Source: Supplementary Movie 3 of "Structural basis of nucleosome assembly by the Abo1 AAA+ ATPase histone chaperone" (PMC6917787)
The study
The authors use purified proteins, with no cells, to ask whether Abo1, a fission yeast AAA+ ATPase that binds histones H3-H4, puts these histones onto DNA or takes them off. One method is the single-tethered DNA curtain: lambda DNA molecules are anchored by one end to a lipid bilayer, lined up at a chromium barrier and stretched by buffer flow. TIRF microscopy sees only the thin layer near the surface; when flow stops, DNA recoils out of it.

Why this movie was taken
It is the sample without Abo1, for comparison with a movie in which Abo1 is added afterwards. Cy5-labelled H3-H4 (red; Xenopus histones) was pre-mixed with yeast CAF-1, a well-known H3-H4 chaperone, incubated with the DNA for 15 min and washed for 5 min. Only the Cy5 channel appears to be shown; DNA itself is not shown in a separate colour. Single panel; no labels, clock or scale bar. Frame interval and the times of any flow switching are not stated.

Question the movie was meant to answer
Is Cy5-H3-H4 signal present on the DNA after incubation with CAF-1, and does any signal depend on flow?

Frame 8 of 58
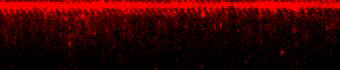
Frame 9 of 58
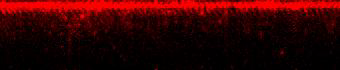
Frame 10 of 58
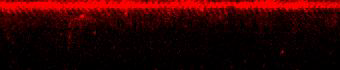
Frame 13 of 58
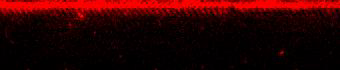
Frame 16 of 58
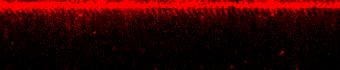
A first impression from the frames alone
A near-barrier H3-H4 spot my notes called adsorbed appears to move with flow, so it is probably on DNA. Seen: the spot stays bright in both relaxations, which is why I called it stuck. By eye in the close-ups it lies nearer the barrier when the curtain is relaxed (14-16 and 33-38) than when extended (23-28 and 43-58). It moves inward step by step over 30-33. After each re-extension it seems to drift back outward over several frames (17 to about 25; 39 to about 43), while the curtain as a whole refills in about two. The weak spot partway out hardly moves in the same frames, so stage drift is unlikely. Inference: this is a large histone cluster on a DNA segment near a tether, short enough to stay in the evanescent field when relaxed. The slow outward phase could be histone-bridged loops near the tether opening under tension, which is highest there, or the flow reaching its final rate slowly. Caveats: scatter is a large part of the shift (the spot also wandered in frames 4-7), and a fixed and a mobile spot could overlap; frame 40 looks double.

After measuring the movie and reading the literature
A "stuck" histone spot shifts with flow
One bright histone spot that stays visible when the flow stops is not fully stuck: it shifts about 2-3 pixels toward the barrier and returns when flow resumes, so it may be on DNA that is itself partly held at the surface.

Histones on DNA should vanish when flow stops, because the DNA recoils out of the thin lit layer; histones stuck to the surface should stay put. The first reader noticed a bright spot near the barrier that stays lit but seems to move with flow.

The movement is there, in 1 of 11 trackable persistent spots and over two relaxations. The spot sits at about 16-17 px when the curtain is extended and at 14.6 and 13.5 px in the two relaxations. The weak reference spot does not make this move, stage drift is at most about 0.6 px, and a fixed artificial spot does not reproduce it. The profile moves as one peak. Alignment with flow is good but not overwhelming: 3rd of 58 possible shifts.

The timing claims hold less well. The inward steps over 30-33 are seen, but in the first relaxation the spot stayed out about five frames after the curtain began to collapse. The slow outward drift in 17-29 is absent after frame 39, so neither loop opening nor a slow flow ramp is needed.

The cause is untested: there is no DNA channel and no flow log. A reversible shift needs something elastic, most simply DNA. The reader's idea, a short segment beside a normal tether, remains possible for this spot. Two things count against it. Four of five clusters at similar distance recoil farther, although they may hide in the barrier glare rather than leave the field. And in Movie 4, 5 of 17 tracked spots behave this way; one, near the curtain's free end, slides between about 51 and 45 px in both cycles while lit. That one must be held partly away from the barrier. Movie 1 gave 0 of 35 and Movie 2 0 of 4; no spot in any movie moved the opposite way. These movies differ in more than CAF-1, so no CAF-1 effect is claimed.

My reading is a histone cluster on DNA, perhaps also surface-held, leaving a short arm for flow to stretch. The surface hold is an inference carried over from Movie 4.

The paper uses a two-way rule and analysed only vanishing peaks. Its authors told reviewers that non-specific binding can stop DNA recoiling. Fig. 2, Fig. 7f-g and Supplementary Figs 2-3 do not describe visible-but-shifting spots. What is left as new is small: a few in-between spots, in these two movies, showing that 'still visible with flow off' need not mean 'not on DNA'. It does not threaten the paper's conclusion.

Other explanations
1. Reader's version, a free DNA segment close to a normal barrier tether (~25%). For: near the barrier, small shift, and not excluded for this spot. Against: four of five clusters at similar distance recoil farther, and Movie 4 x=112 shows the behaviour ~40 px from the barrier.

2. Histone-bridged loops opening as the cause of the slow drift (<5%). Against: drift absent after frame 39 and reversed in 1-7.

3. Slow flow ramp as the cause of the drift (~10%). Against: curtain front at ~52-53 px by frame 17-18 with no later advance.

4. Fixed plus mobile spot, or two alternating spots (~10%). Against: almost no signal at the relaxed position when extended, and intermediate positions in 30-33. Frame 12 looks double, so exchange in cycle 1 is not fully excluded.

5. Drift, glare, or compression at the (80,16) macroblock corner (<5%). Against; larger Movie 4 shifts far from that corner.

6. Bilayer-adsorbed aggregate without DNA (~10%). Against: it returns when flow stops, which needs a restoring force.

7. Wander unrelated to flow (~5%). For: alignment rank 3 of 58 and drift in frames 1-7. Against: same direction in both cycles and the Movie 4 repeats.

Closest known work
- Nearest: PMC6917787, the source (opened: passages, Figs 2 and 7, Supplementary Figs 2-3, peer review passages). Same assay and flow on/off test; already says surface sticking stops DNA recoiling. Left as new: single spots that stay lit AND shift reversibly, 1 of 11 in Movie 3 and 5 of 17 in Movie 4.
- PMC12377632 (opened, passages): lambda DNA with a quantum dot at the free end tracked in TIRF under flow. Same flow-driven displacement; designed single tether, no histones.
- PMC13398501 (opened, passages): single- and double-tether flow-stretch protocol, non-specific DNA-surface binding; double-tethered DNA looks similar with and without flow. No partly held moving spot in the passages read.
- PMC8280724 (opened, passages): oriented soft DNA curtains; surface passivation only.
- PMC5404915 (not opened; abstract opening in search): CAF-1 tetrasome assembly.
- Fazio et al. 2008, cited by the authors: not read.

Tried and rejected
- Spot x~125, y~13 as target or second example: unstable fits in the barrier glare.
- Movies 3 and 4 as the same field: no convincing match (r 0.17 extended, 0.33 relaxed, against 0.86 within Movie 3), so spots cannot be followed before and after Abo1.
- Fixed-plus-mobile superposition: profiles do not support it.
- Stage drift as the whole explanation: up to ~0.6 px only.
- The looser match in a check (8 of 16 in Movie 4, 2 of 10 in Movie 3, 1 of 28 in Movie 1 above 1 px) includes wrong pairings; replaced by the frame-by-frame tracker, which also drops many seeds as untrackable (8 of 19 in Movie 3, 10 of 27 in Movie 4).
- Five of the 11 Movie 3 tracks, and 28 of 35 in Movie 1, stay within 0.7 px in all phases; the others scatter without following flow.
- No real-time rate: frame interval not stated.
- Not possible with these files: DNA imaging, logged flow, a bare-DNA dye control.

